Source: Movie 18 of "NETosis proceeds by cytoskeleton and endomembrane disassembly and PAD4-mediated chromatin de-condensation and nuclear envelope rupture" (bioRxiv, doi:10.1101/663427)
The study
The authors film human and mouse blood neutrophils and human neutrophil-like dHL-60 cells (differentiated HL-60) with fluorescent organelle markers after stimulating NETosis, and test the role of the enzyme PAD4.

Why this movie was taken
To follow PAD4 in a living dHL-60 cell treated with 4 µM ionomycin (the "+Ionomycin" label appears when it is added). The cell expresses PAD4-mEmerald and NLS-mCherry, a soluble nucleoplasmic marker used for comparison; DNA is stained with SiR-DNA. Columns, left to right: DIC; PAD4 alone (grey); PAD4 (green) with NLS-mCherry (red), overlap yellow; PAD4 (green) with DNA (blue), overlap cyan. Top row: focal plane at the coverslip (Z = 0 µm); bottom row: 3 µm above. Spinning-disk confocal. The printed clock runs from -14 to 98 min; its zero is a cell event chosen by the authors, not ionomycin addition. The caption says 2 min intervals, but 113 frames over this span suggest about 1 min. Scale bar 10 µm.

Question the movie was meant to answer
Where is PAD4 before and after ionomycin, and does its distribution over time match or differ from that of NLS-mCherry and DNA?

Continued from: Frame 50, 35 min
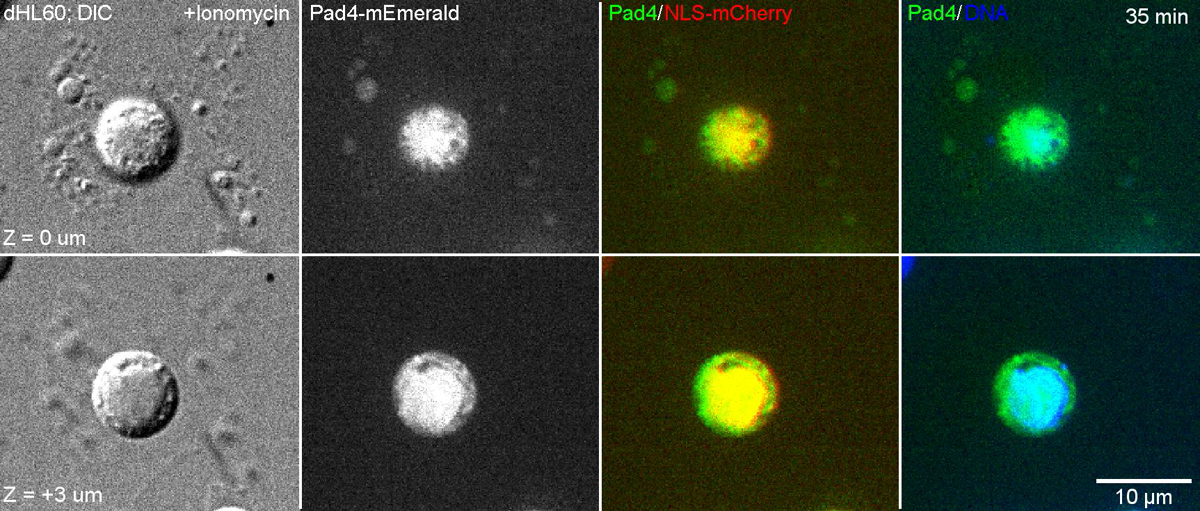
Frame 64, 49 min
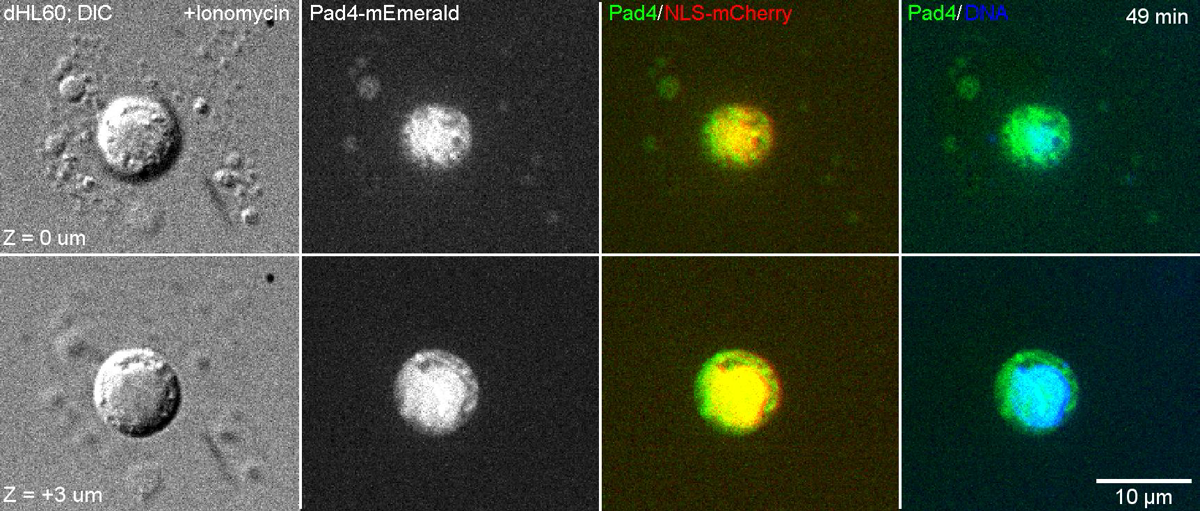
The cell remains on its plateau for another 14 minutes: PAD4 still occupies both compartments, but chromatin has not spread through the cytoplasm. DNA stays within a nucleus about 7 µm across, in a rounded cell still near 9 µm, and keeps the bulge and notch it gained at the swelling. That swelling was thus a discrete step rather than the start of continuous expansion. Something still confines the chromatin, perhaps remaining lamina or envelope, or the chromatin's own cohesion.

PAD4 stays about 1.7 times brighter over the DNA. NLS-mCherry also occupies both compartments but remains sharply concentrated in the nucleus, at least twice its cytoplasmic level, and still dips where SiR-DNA dips. The two proteins are therefore not simply mixed through one open space; chromatin binding or a remaining barrier must hold some of each back. PAD4 hardly dims, the shed vesicles keep their PAD4, and the cell keeps its sharp edge, so there is no sign of loss through the plasma membrane.

The largest unlabelled gaps beside the nucleus hold their positions, so the organelles there are barely moving, probably because they are packed against the rim and active transport has slowed.

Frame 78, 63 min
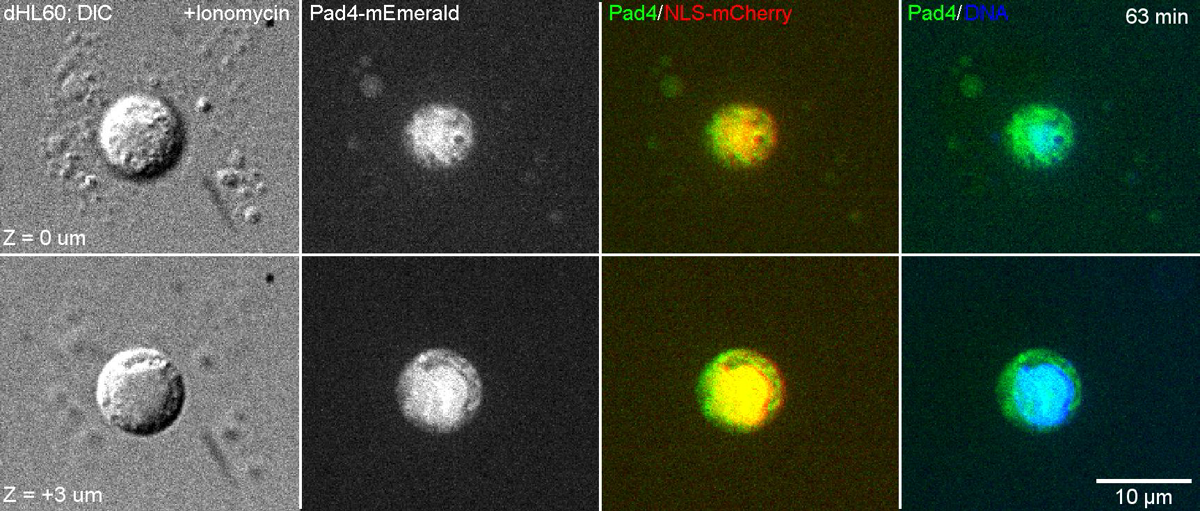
The cell stays on its plateau for a further 14 minutes, but PAD4 is becoming unevenly distributed inside the nucleus. Faint streaks now stand out, brightest along a branching track near the nuclear centre where SiR-DNA is slightly weaker. NLS-mCherry shows no matching enrichment and continues to follow the DNA. PAD4 is probably not gathering on bulk chromatin; an infolding of the envelope, a nucleolar remnant or an aggregate could collect it.

PAD4 and NLS-mCherry remain in both nucleus and cytoplasm, while the DNA keeps its extent, about 7 µm across in a cell still about 9 µm wide. Releasing PAD4 from the nucleus, and giving it almost 40 minutes since the swelling, has therefore not been enough to spread chromatin through the cytoplasm. Remaining lamina or envelope may still have to fail, perhaps by slow proteolysis.

The PAD4-poor gaps near the nucleus form a broken crescent along its flank that has hardly changed, so the organelles there are still packed in place. PAD4 dims by about 5%. The cell keeps a sharp PAD4 edge and the shed vesicles also fade, so bleaching explains this better than plasma membrane leakage, though a slow loss cannot be excluded.

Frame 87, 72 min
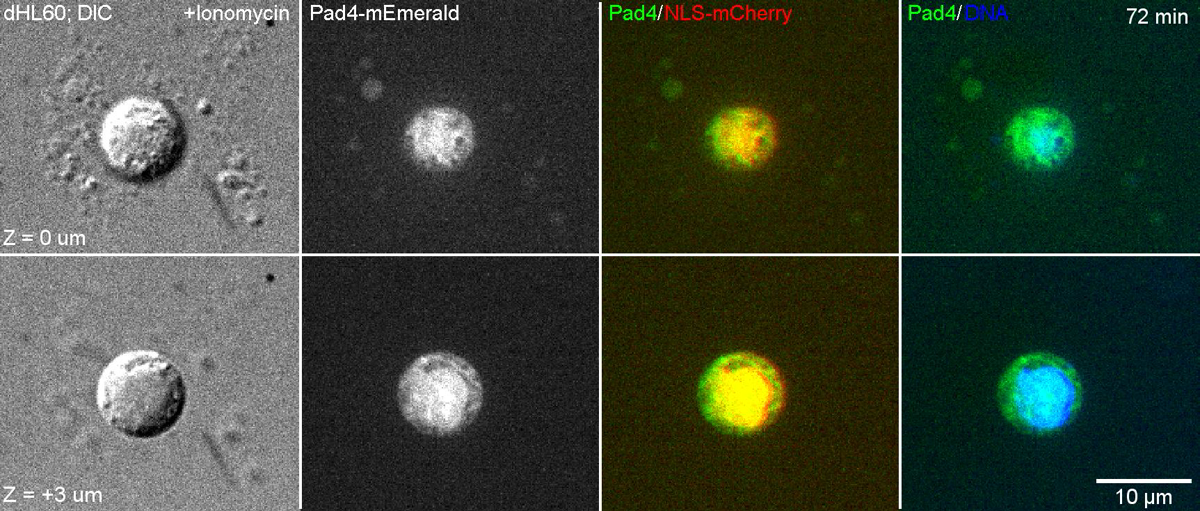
The cell remains on its plateau for another nine minutes, with its chromatin still confined although the nuclear barrier began to leak long ago. DNA keeps its extent of about 7 µm inside a cell of about 9 µm, and both PAD4 and NLS-mCherry still occupy nucleus and cytoplasm. More than 45 minutes have now passed since the swelling, so whatever holds the chromatin in, whether remaining lamina or envelope or the chromatin's own cohesion, is giving way slowly if at all.

The PAD4 streaks inside the nucleus persist and, if anything, sharpen, still over slightly DNA-poor tracks and without NLS-mCherry. Their fixed position suggests PAD4 held on a stable structure rather than moving freely in nucleoplasm.

The PAD4-poor crescent beside the nucleus is no more continuous than before, so the organelles there are not visibly merging. The cell keeps its sharp PAD4 edge, so its plasma membrane has not visibly opened to protein. PAD4 is still about 1.7 times brighter over the DNA, but with organelles excluding it from much of the cytoplasm, this ratio alone does not show chromatin binding.

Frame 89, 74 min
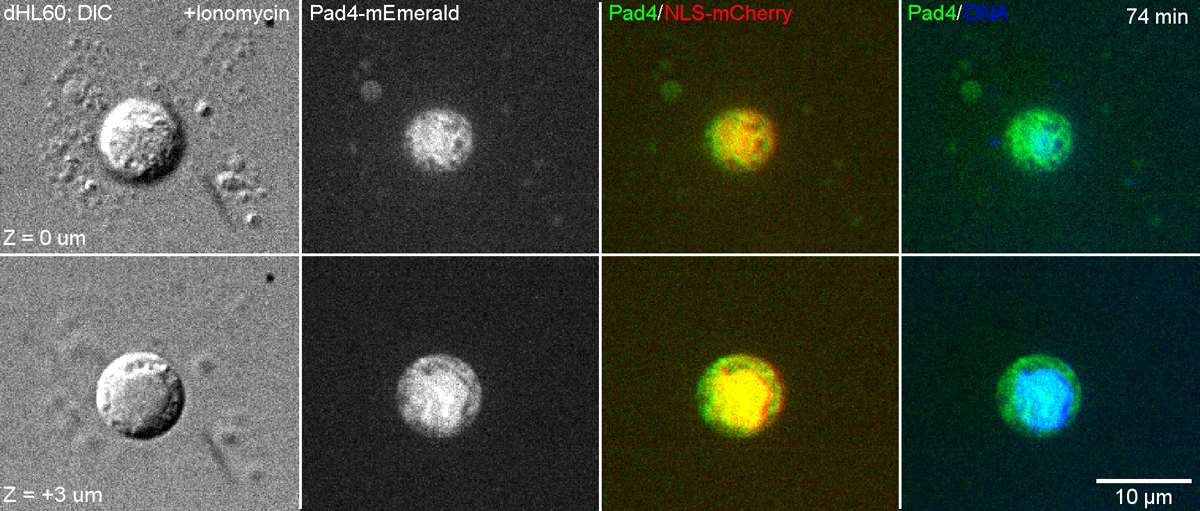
The followed cell does not visibly change over these two minutes. Its DNA stays within about 7 µm of a cell still about 9 µm wide, PAD4 and NLS-mCherry remain in both nucleus and cytoplasm, and PAD4 still ends sharply at the cell edge. Chromatin therefore remains confined and the plasma membrane still retains protein. The shallow notch in the DNA outline persists too, which suggests the chromatin is barely moving.

At 73 min another rounded cell drifts past and is gone a minute later, so it was not attached. In it, SiR-DNA fills almost the whole visible cross-section at 3 µm, and PAD4 and NLS-mCherry overlap it evenly, leaving only a thin PAD4-containing rim. This could be a cell whose chromatin has expanded further than in the followed cell, but its history is unseen and a large, rounded nucleus could look similar. Its weaker PAD4 relative to NLS-mCherry may simply reflect expression.

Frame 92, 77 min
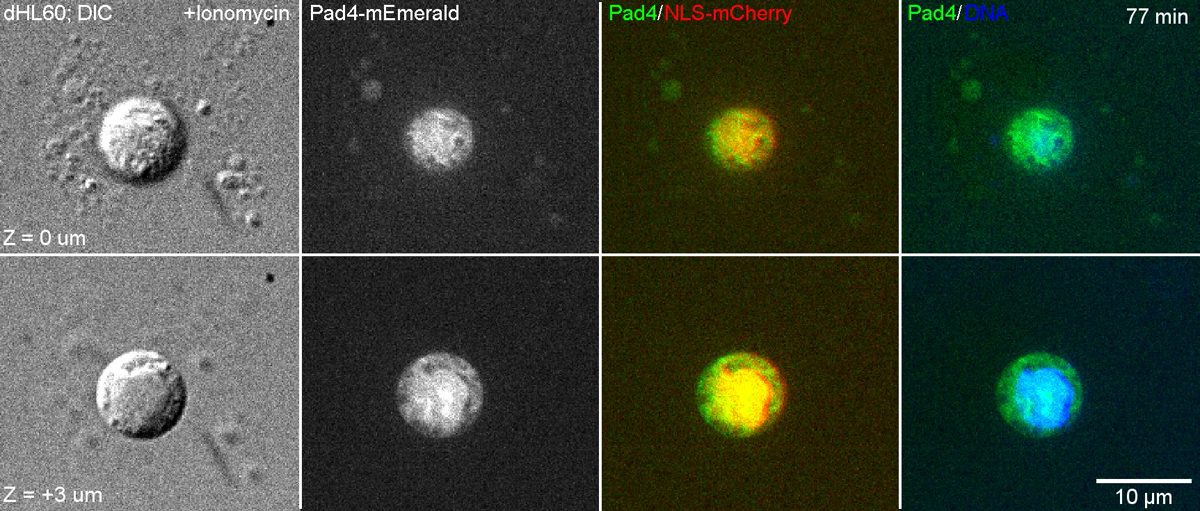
The cell stays on its plateau, with chromatin still confined and the plasma membrane still holding in the PAD4 and NLS-mCherry that left the nucleus. DNA keeps its extent of about 7 µm and its notched outline, PAD4 ends sharply at the cell edge, and the shed vesicles stay in place.

The one possible change is in the cytoplasm. The PAD4-poor crescent along the nuclear flank looks slightly wider, and the cell outline in DIC may be larger by 0.2-0.3 µm, with the organelles near the rim less crisply separated. Slow water uptake by a cell losing control of its ions, or swelling organelles, could do this before the plasma membrane fails. However, the difference is close to frame-to-frame variation and a small tilt or focus shift could explain it, so swelling is only a guess. There is no matching nuclear expansion, so whatever confines the chromatin has not visibly given way.

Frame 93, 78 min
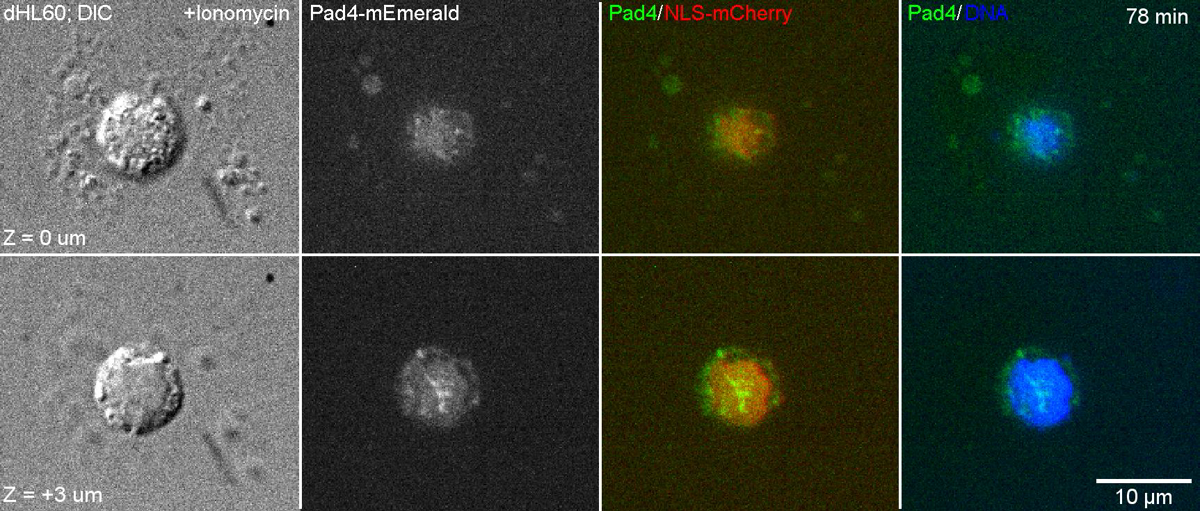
The plasma membrane now fails: within a minute the cell loses much of its soluble PAD4 and NLS-mCherry. Both dim abruptly, most clearly in the cytoplasm, and PAD4's smooth rim breaks into patches and spots. The shed vesicles keep their signal, so bleaching or a focus shift cannot explain the loss. In DIC the outline roughens and granules stand out more sharply, as expected if dissolved protein drains out and leaves organelles behind. The possible swelling at 77 min might have been a prelude, but the cell has not burst apart.

The chromatin loosens a little as the membrane opens: its section at 3 µm widens from about 6.6 to 7.1 µm, and more DNA signal reaches the coverslip plane. Ion exchange with the medium or loss of surrounding protein could let it swell. At 3 µm its bluer look comes from losing PAD4, and saturation hides any change in SiR-DNA brightness there. The DNA keeps its notched outline, so membrane opening precedes any visible chromatin release.

Some PAD4 stays over the DNA. Branching streaks, faintly visible beforehand, stand out once the soluble protein drains; they run along slightly DNA-poor tracks and lack NLS-mCherry enrichment. Folded envelope or other nuclear remnants would fit better than bulk chromatin. Most PAD4 was probably soluble.

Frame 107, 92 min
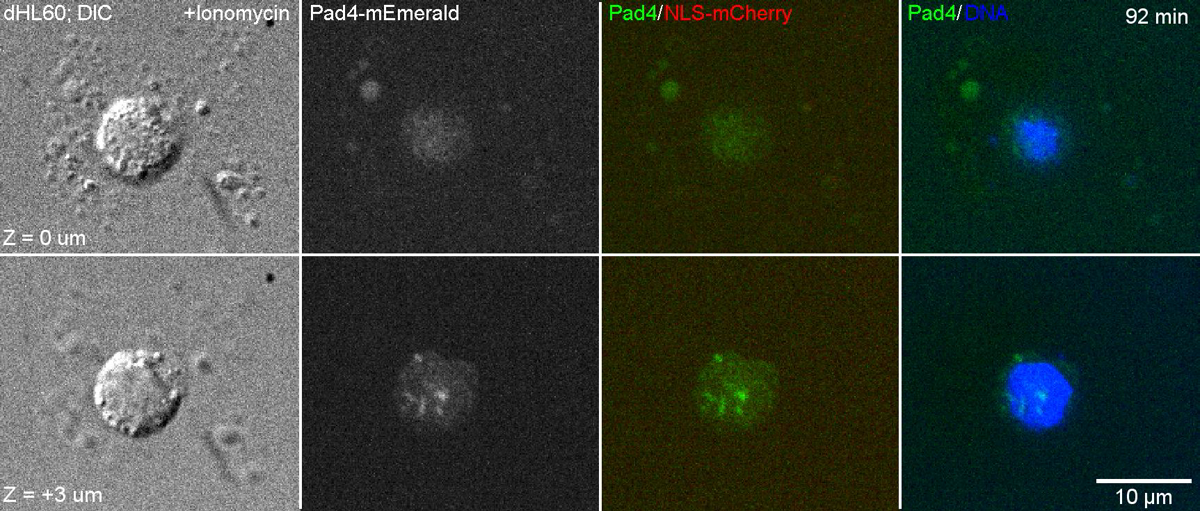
The opened cell finishes losing its soluble nuclear protein while its DNA stays put. NLS-mCherry, which at 78 min still filled the nucleus after most had left the cytoplasm, falls sharply by 80 min and is near background by 83 min. The nuclear remnant, or weak binding of the basic NLS to DNA, may have delayed it by those few minutes.

PAD4's diffuse signal also drops by 80 min, but a residual haze and the streaks over the DNA then persist. That separates PAD4 from NLS-mCherry: a minority is held on something insoluble. The streaks keep to slightly DNA-poor tracks, which favours folded envelope, nucleolar remnants or aggregates over bulk chromatin. They hold their branched form until about 88 min, then look like separate short rods and spots by 90-92 min. The DNA section at 3 µm narrows at the same time, from about 7.2 to 7.0 µm, so a tilting or settling cell brought to a different optical section explains this at least as well as breakup.

DNA keeps its angular outline, so an open plasma membrane has not been enough to release chromatin over 14 minutes.

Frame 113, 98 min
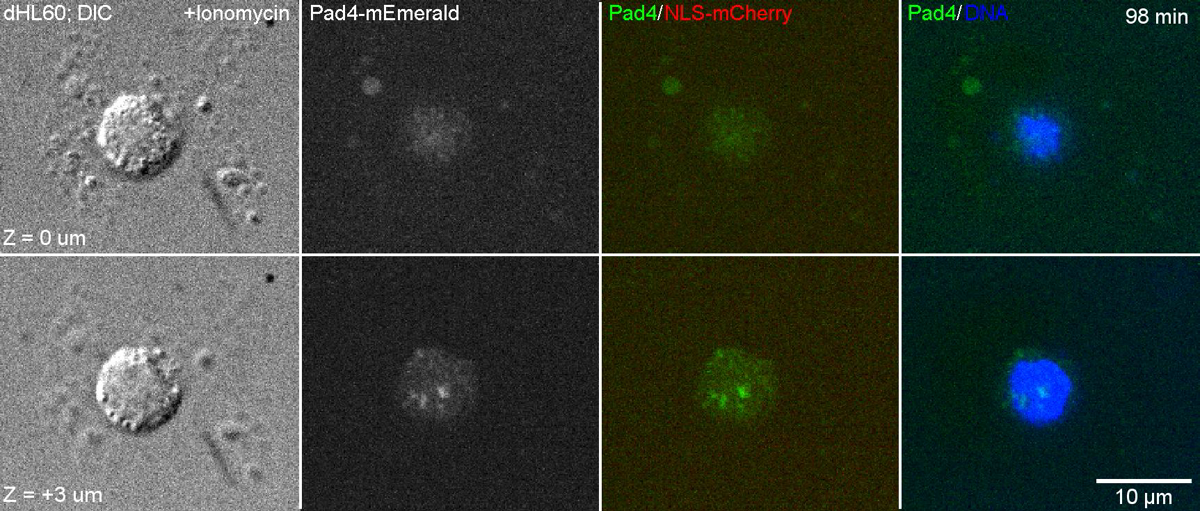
The opened cell stays as a stable remnant through the end of the movie. Its chromatin remains within the same angular outline, about 7 µm across, so 20 minutes after the plasma membrane failed, this cell has not released its DNA.

The small retained PAD4 fraction persists, while NLS-mCherry remains near background. The brightest PAD4 spot over the DNA holds its place and the shorter rods only vary in sharpness, so the earlier suggestion of continuing breakup gains no support. A faint haze and small patches also extend beyond the DNA toward the cell rim, so some signal is probably held on cytoplasmic remnants or granules, with autofluorescence possible. PAD4 dims only slightly, by about a tenth, so what remains is firmly held.

Over the whole movie, PAD4 begins in the nucleus with NLS-mCherry, leaks into the cytoplasm a few minutes after it, and is mostly lost when the plasma membrane opens. It thus behaves largely as a soluble protein, parting from the DNA and leaving a minority behind on structures that do not follow bulk DNA.

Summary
PAD4 is a calcium-dependent enzyme thought to loosen chromatin by citrullinating histones. At rest it sits with NLS-mCherry inside a lobed nucleus and stays there while the cell migrates (-14 to -4 min). The ionomycin label appears at -3 min, when calcium should enter, though it was not measured. The cell then retracts, and by 0 min it sheds vesicles that stay beside it. It rounds by 8-10 min, and the nucleus becomes spherical. From 13 min NLS-mCherry, then PAD4, leaks gradually into the cytoplasm while the DNA section narrows slightly. At 25 min the nucleus abruptly swells from about 6.2 to 6.7 µm and bulges on one flank, probably through chromatin decondensation and local envelope rupture. A plateau of about 50 minutes follows. At 78 min the plasma membrane opens and much of the soluble protein escapes; NLS-mCherry is near background by 83 min. A little PAD4 remains. The DNA is still confined at 98 min, so the cell does not complete NETosis within the movie.

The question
The movie answers this partly: clearly for overall location in this one cell, less so for binding. Before ionomycin, and through shedding and rounding, PAD4 is nuclear and matches NLS-mCherry and DNA (-14 to 8 min). From about 13 to 22 min both proteins enter the cytoplasm, PAD4 a few minutes later, and part from the DNA. Both occupy both compartments until 77 min while staying brighter in the nucleus, and most is lost from 78 min. PAD4 differs in leaking later, in dropping in the nucleus at 25 min, and in gathering into slightly DNA-poor streaks that outlast the soluble pool; NLS-mCherry instead follows DNA texture during the plateau. Early saturation hides any bound fraction, channel misalignment of about half a micrometre limits fine comparison, and PAD4 activity is not shown.

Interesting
NLS-mCherry enters the cytoplasm before PAD4: it levels off by about 17 min, while PAD4 is still rising at 22 min. The nuclear barrier may first pass small proteins, or binding may delay PAD4. I am fairly confident of the order in this cell, since it rests on the timing of each cytoplasmic signal rather than its brightness, but not of the cause. Inert nuclear proteins of graded size, imaged unsaturated with a PAD4 mutant that binds chromatin poorly, would separate these.

Chromatin bulges on one flank but stays confined for over 70 minutes after the nuclear swelling and 20 minutes after the plasma membrane opens. Lamina remnants or chromatin cohesion may hold it, or decondensation may be incomplete. I am confident of the confinement in this cell, not of its cause. Lamin and envelope markers, histone citrullination staining and added protease or DNase would help; lower SiR-DNA doses would check for an effect of the dye.

The residual PAD4 forms streaks and spots that do not follow bulk DNA. They emerge gradually before the membrane opens (by about 63 min) and stand out from 78 to 98 min. It could be bound to folded envelope, nucleolar remnants or aggregates. The residue is clear, its identity unknown. Envelope co-labelling, DNase treatment, catalytically dead PAD4 and an mEmerald-only control would test this.

